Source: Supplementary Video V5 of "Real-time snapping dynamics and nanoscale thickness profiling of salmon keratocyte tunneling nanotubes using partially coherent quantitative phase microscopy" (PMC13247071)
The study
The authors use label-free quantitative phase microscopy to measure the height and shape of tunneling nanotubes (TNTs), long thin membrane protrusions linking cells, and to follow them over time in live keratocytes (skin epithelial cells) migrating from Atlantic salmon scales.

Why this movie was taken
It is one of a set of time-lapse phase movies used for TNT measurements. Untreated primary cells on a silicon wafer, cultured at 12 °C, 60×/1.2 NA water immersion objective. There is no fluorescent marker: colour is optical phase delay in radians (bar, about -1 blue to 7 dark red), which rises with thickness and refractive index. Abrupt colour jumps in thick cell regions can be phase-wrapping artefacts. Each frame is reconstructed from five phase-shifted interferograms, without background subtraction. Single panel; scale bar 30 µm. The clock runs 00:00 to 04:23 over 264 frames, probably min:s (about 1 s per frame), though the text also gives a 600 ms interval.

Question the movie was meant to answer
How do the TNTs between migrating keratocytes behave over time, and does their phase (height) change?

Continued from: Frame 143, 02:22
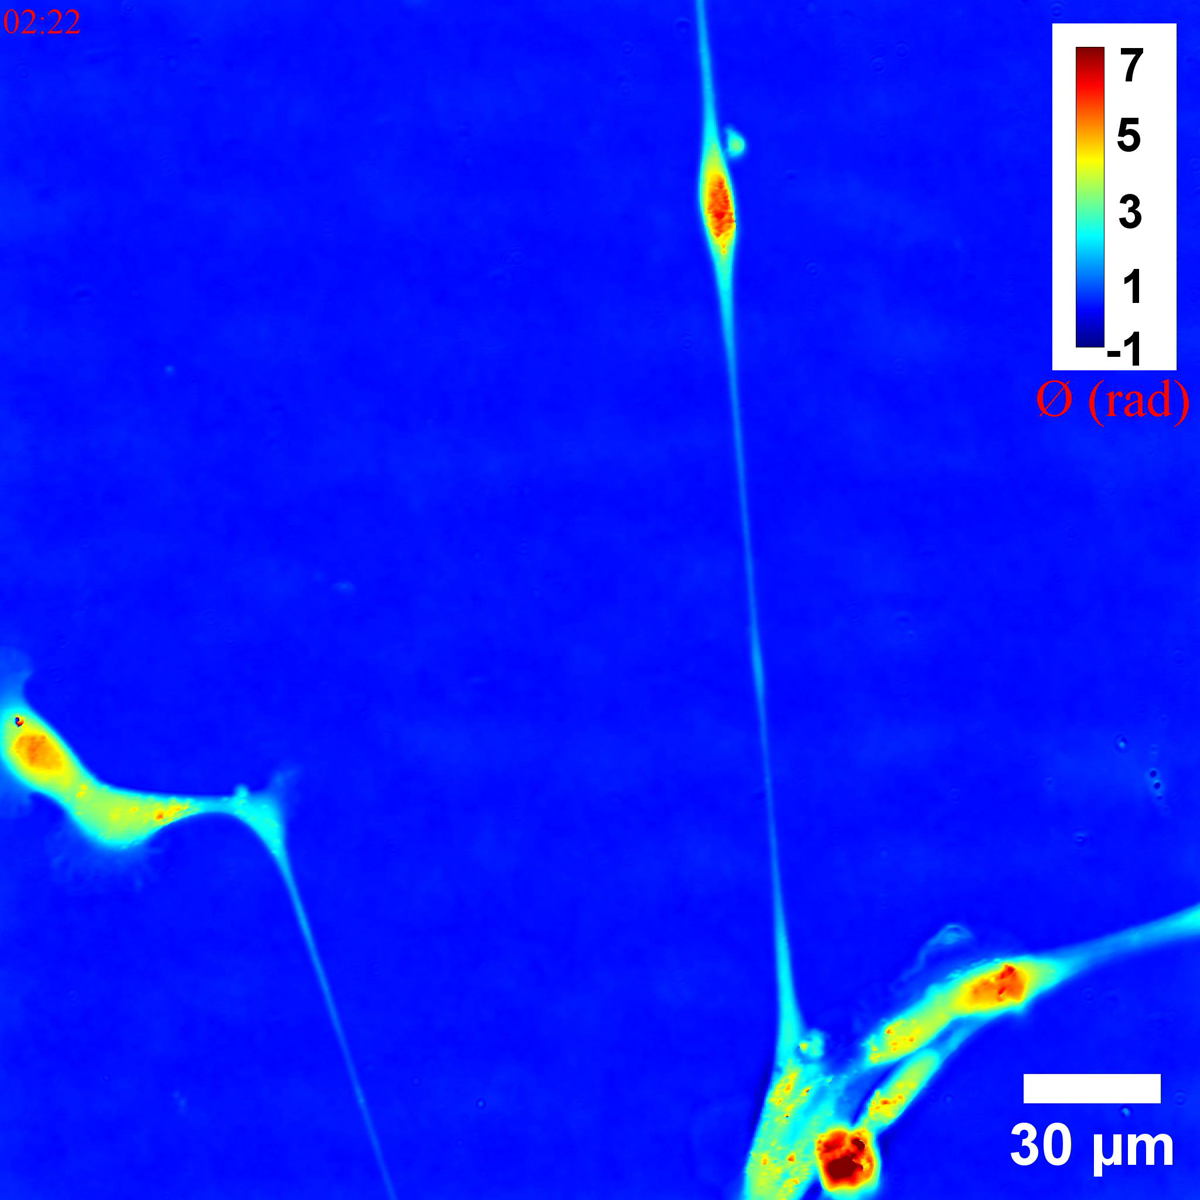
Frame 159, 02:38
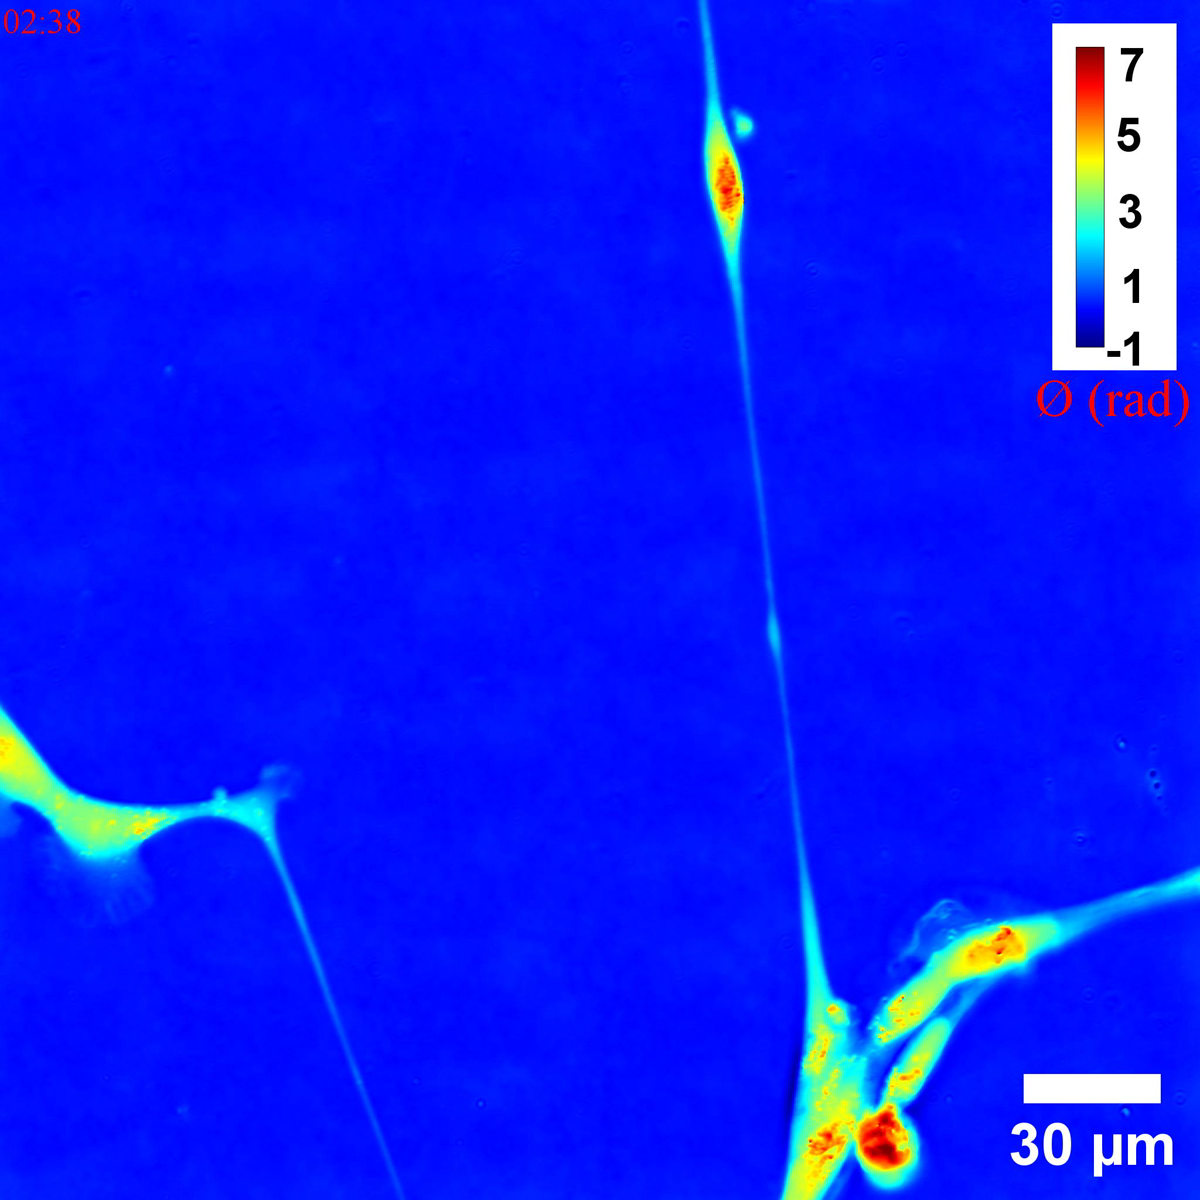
The far foot is now being carried along with its neighbours rather than staying nearly fixed. The cone base, rounded cell and thick cell all advance about 8-9 µm while debris on the substrate stays put, so this is probably group crawling or a shared pull. About 4 µm of it comes as a sideways slip of the rounded cell and cone base between 02:26 and 02:29, which suggests a sudden loss of adhesion. The spindle and nodule travel 4-5 µm toward the cluster, but the foot follows closely enough that the segment between spindle and foot stops lengthening.

In that segment, the swelling that has ridden about 100 µm behind the spindle since the start tightens into a compact bead of about 1.4 rad above background and moves 7 µm, gaining only about 2 µm on the spindle. Its constant spacing favours a lump of membrane or cytoplasm carried along with the thread over cargo being transported through it. Beading is known to arise in membrane nanotubes from changes in tension or composition (PMC7018976); phase cannot tell which applies.

The thick cell's core eases from about 5.5 to 5 rad as its ruffle broadens, so spreading continues. Denser granular cytoplasm enters the cone base, and the knob beside it compacts.

The neighbour's front core crawls out of view, while its rear lamellipodium fans wider.

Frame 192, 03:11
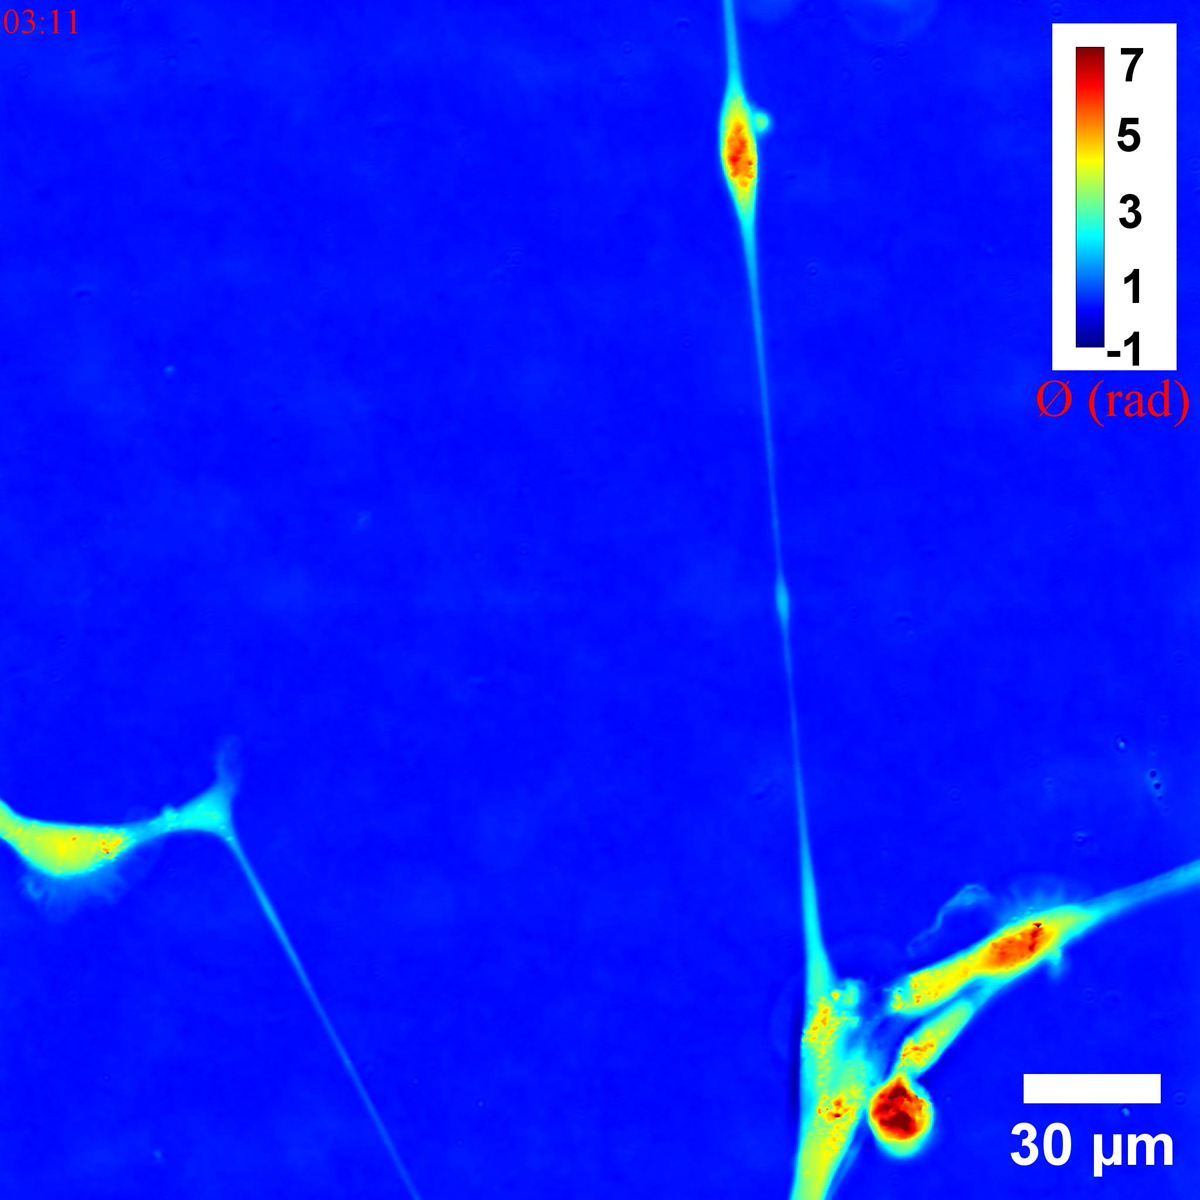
The bridge system now shifts as one unit. The spindle, the bead and the dense granules at the far foot all travel about 7-9 µm toward the cluster. The bead keeps its distance of about 99 µm from the spindle, which favours membrane carried along over cargo being delivered. Although its length hardly changes now, the thread goes on thinning: beyond the bead it falls from about 0.5 to 0.4 rad above background, and between spindle and bead it begins to fall as well. Material is therefore probably draining from the thread into its thicker ends, while the bead itself persists. The nodule moves mainly sideways while the spindle slides up alongside it, so their joint travel was temporary.

The thick cell beside the foot tightens again. Over about 20 s it straightens along its long process as its core rises from about 5 to 5.5-6 rad, while the spindle holds steady; renewed contraction or stretch is likely. Its old ruffle is left standing off as a thin loop as a ribbed lamellipodium spreads over the core, so protrusion has relocated. Its trailing end parts from the cone, leaving thin membrane strands across the gap.

The neighbour's tail junction slides about 9 µm outward, faster in the second half, and its ruffle narrows to a spike. The anchor is yielding further as the rear body crawls outward, but the tail remains attached.

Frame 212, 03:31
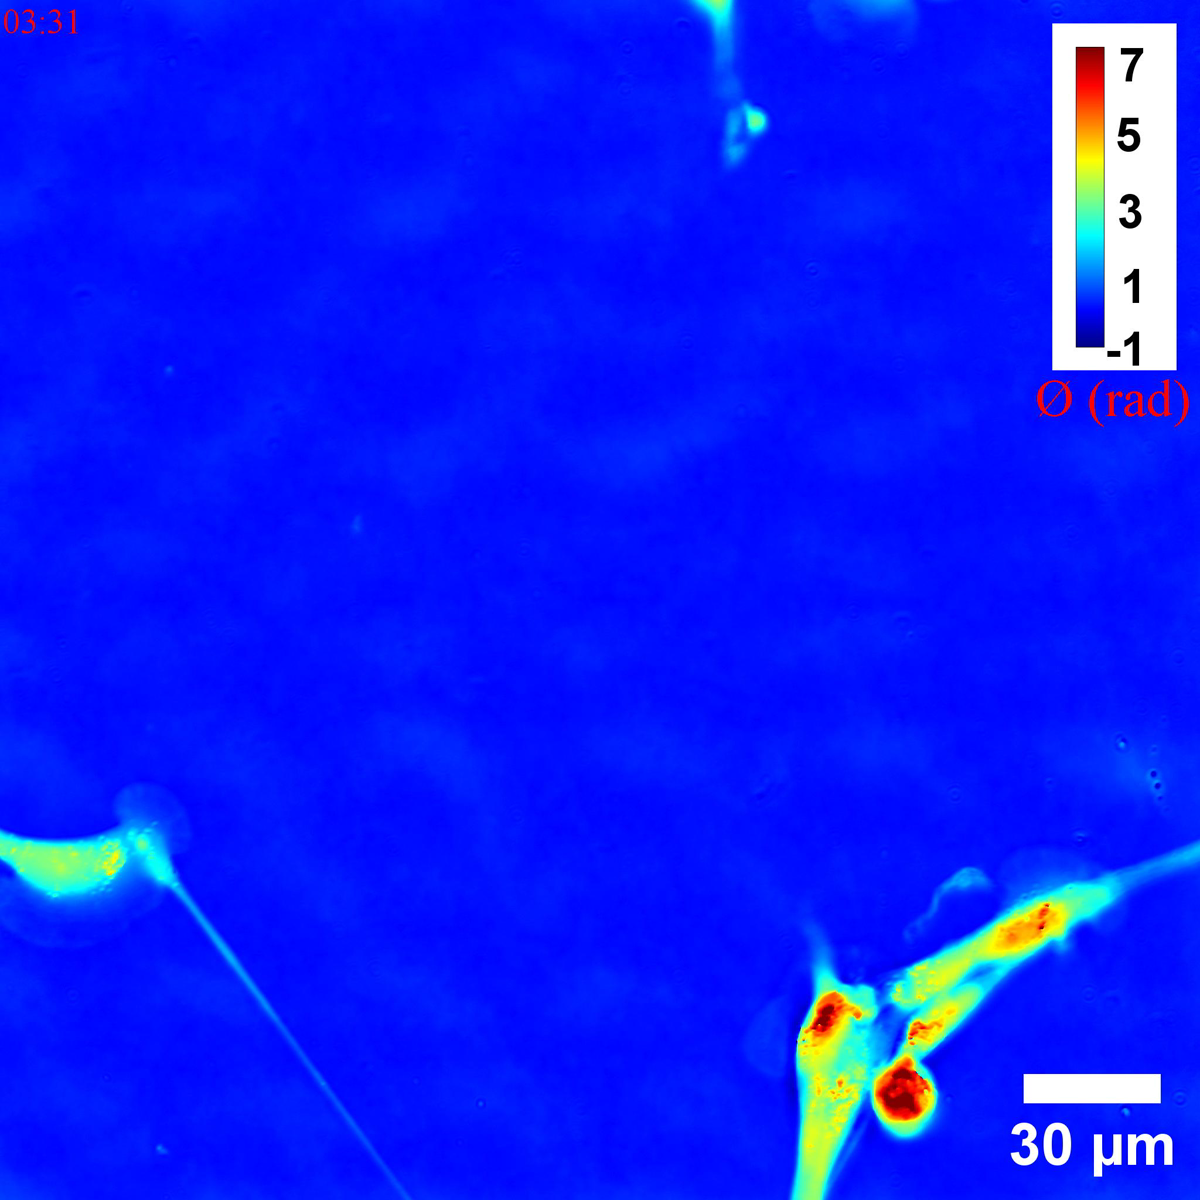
The long bridge segment breaks between 03:22 and 03:24, and its recoil shows that it was under tension. Before that the spindle crept only 3-4 µm in 10 s as the thread beyond the bead thinned to about 0.3 rad above background. At 03:23 the spindle is already recoiling while only a very faint thread remains; by 03:24 it has jumped about 20 µm toward the cluster and a gap of roughly 50-60 µm has opened, so the exact moment of breakage is not resolved. The bead recoils with the cluster-side strand, so the break lies between bead and far cone, in the part that had lengthened and thinned most. This fits failure at the weakest stretch of a tensed thread. The far stub shortens and curls over several seconds, its blurred tip suggesting free membrane moving above the substrate. The nodule stays close to its place, so it is probably anchored separately from the spindle.

The cone base compacts, its granular region rising from about 5 to above 7 rad. Recoil and contraction probably concentrate its contents, while a lamellipodium already forming on its outer flank widens.

Before the rupture, the neighbour's tail junction slips quickly inward and its spike collapses into a knob. The junction has shifted about 18 µm overall, and new lamellipodium surrounds it, but its tail holds.

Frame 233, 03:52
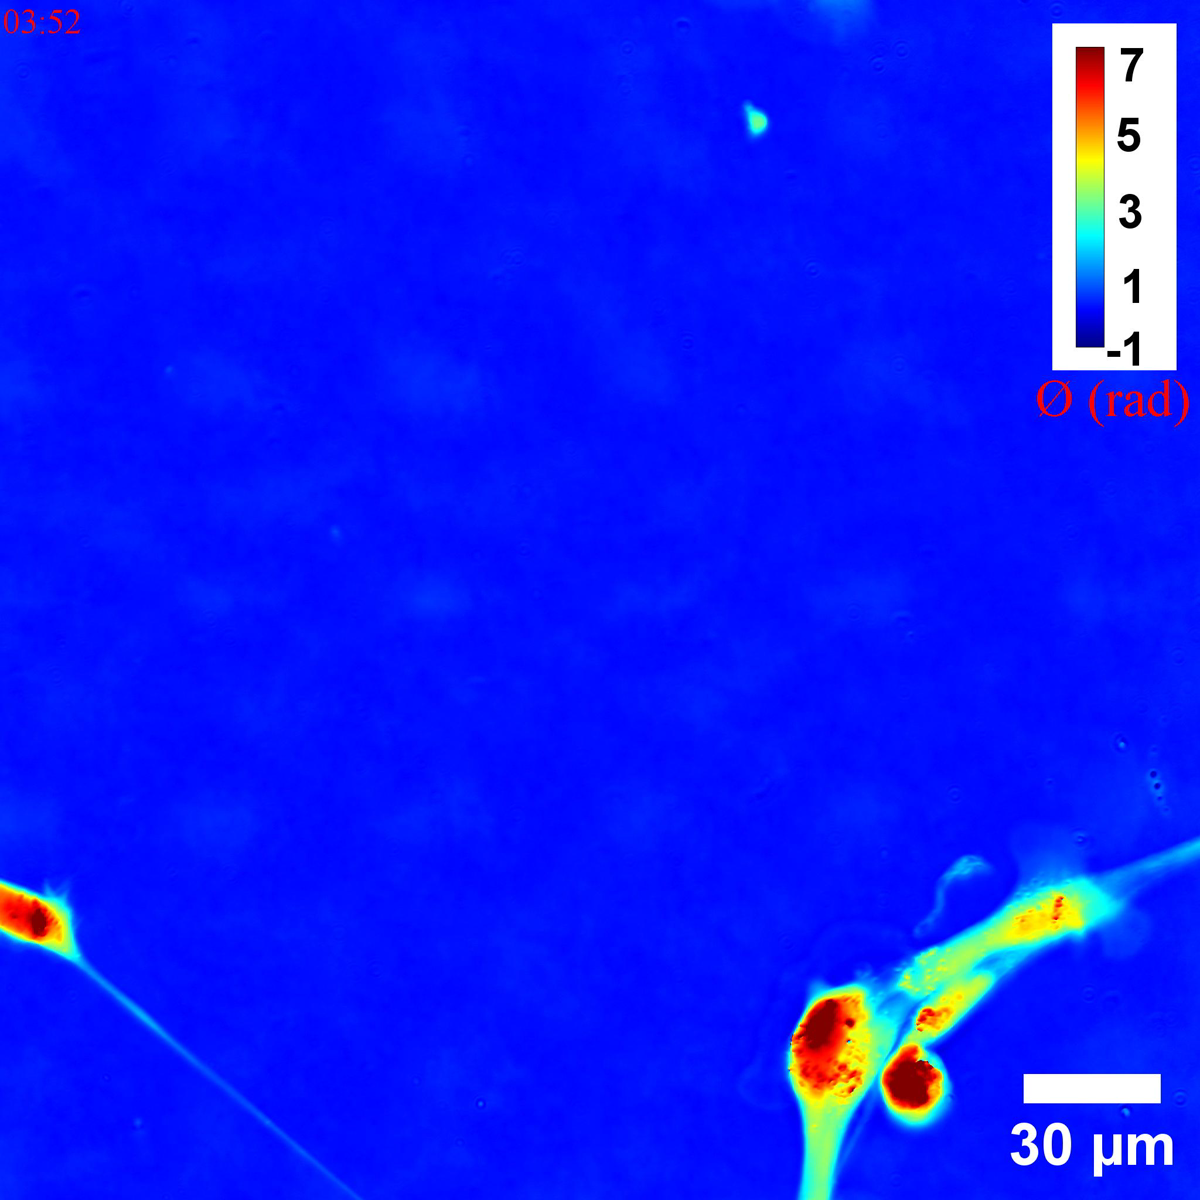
The far cell resorbs its broken bridge. Its stub shortens steadily into the body over about 15 s while a thin lamellipodium fans around the former cone, so the cell probably turns its free end into a leading edge. From then on its contents gather slowly: the high-phase part of its core grows through 03:50, which suits gradual compaction. At 03:51-03:52 phase jumps across the body, and rises in the rounded cell too, while the cell's outline hardly changes. That is too sudden, with too little change of shape, to read as a contraction and may be a reconstruction error. The thick cell beside it holds near 5 rad.

The neighbour's rear body, in contrast, really collapses between about 03:46 and 03:49. It loses its lamellipodium, its tail junction is displaced about 30 µm over the interval, and its core rises from near 4 to about 7 rad. Adhesion failure with contraction is likely. The tail swings but does not break.

On the cluster side the last strand, with its bead, withdraws from view, stranding the nodule, which supports its attachment to the substrate by now.

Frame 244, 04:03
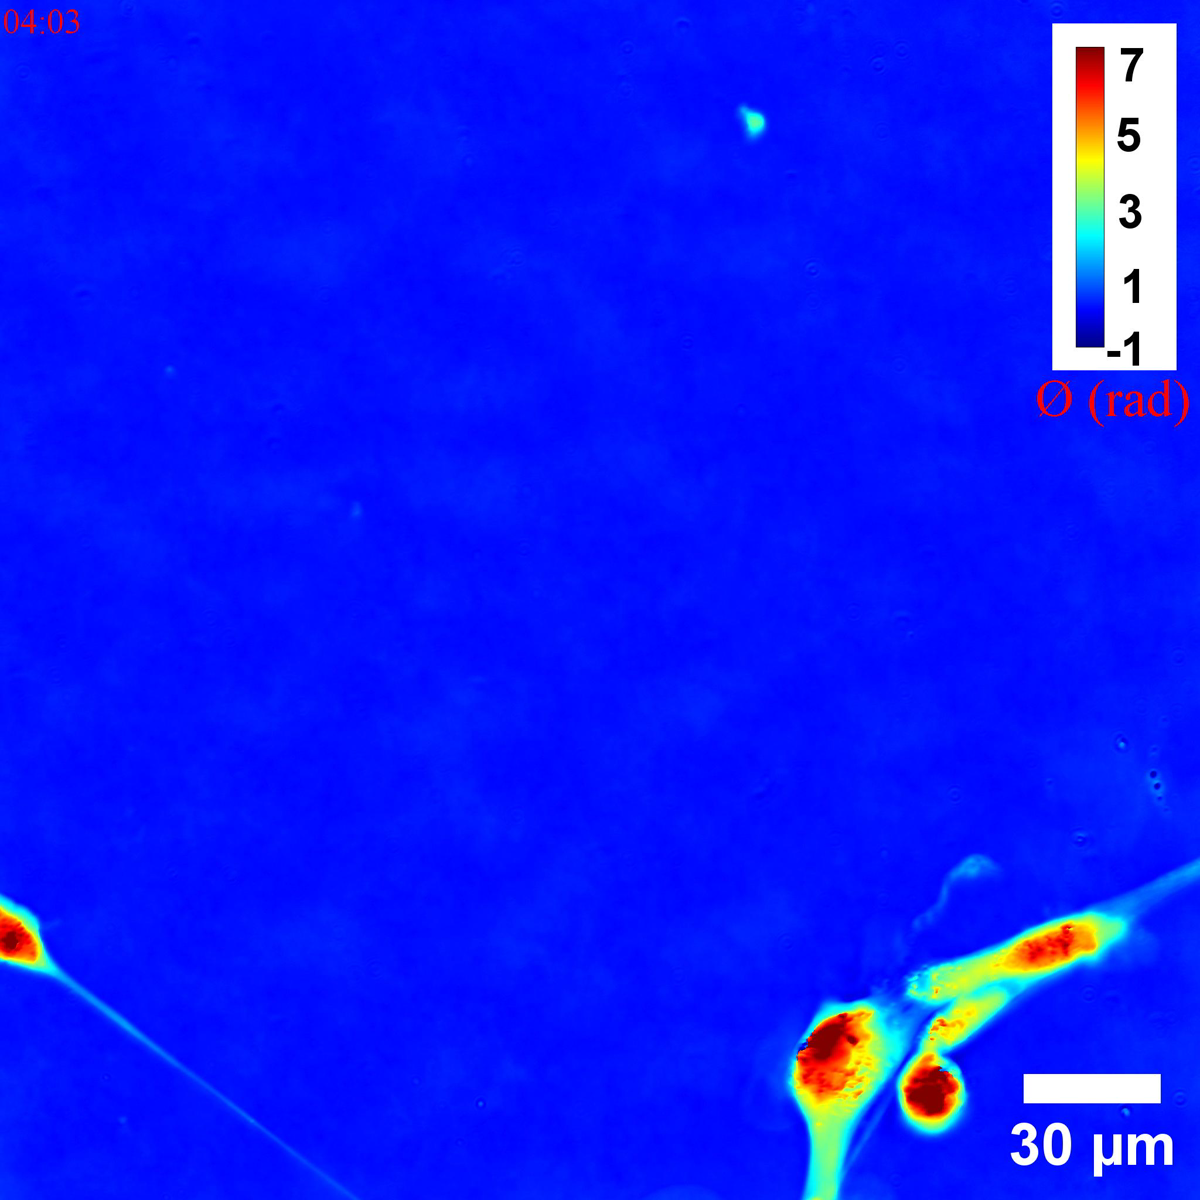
The thick cell beside the far foot now loses its grip, some seconds after the neighbour's rear body collapsed. Between about 03:53 and 03:57 its ribbed lamellipodium shrinks to a spike, then disappears. The core recoils about 8 µm away from that lost edge, the cell straightens, and its core climbs from about 5 to 6 rad and stays there. The far cell's sudden high reading at 03:52 is gone a second later with no change of outline, so it was not a contraction; the cell then resumes its slow rise. A global phase error is unlikely for the thick cell, because its shape changes too. Adhesion failure followed by contraction fits best. Its closeness in time to the neighbour's collapse could reflect a shared disturbance or chance. Its old ruffle loop barely moves, so it is probably a remnant stuck to the substrate.

The rounded cell and the process above it shift 4-5 µm away from the far cell, probably towed by the thick cell. The far cell's core widens gradually, near or above 7 rad, as its thin lamellipodial rim fades, pausing the spreading that followed bridge rupture.

The neighbour's rear body moves further out of view, its tail junction sliding about 6-7 µm while the tail stays intact and taut.

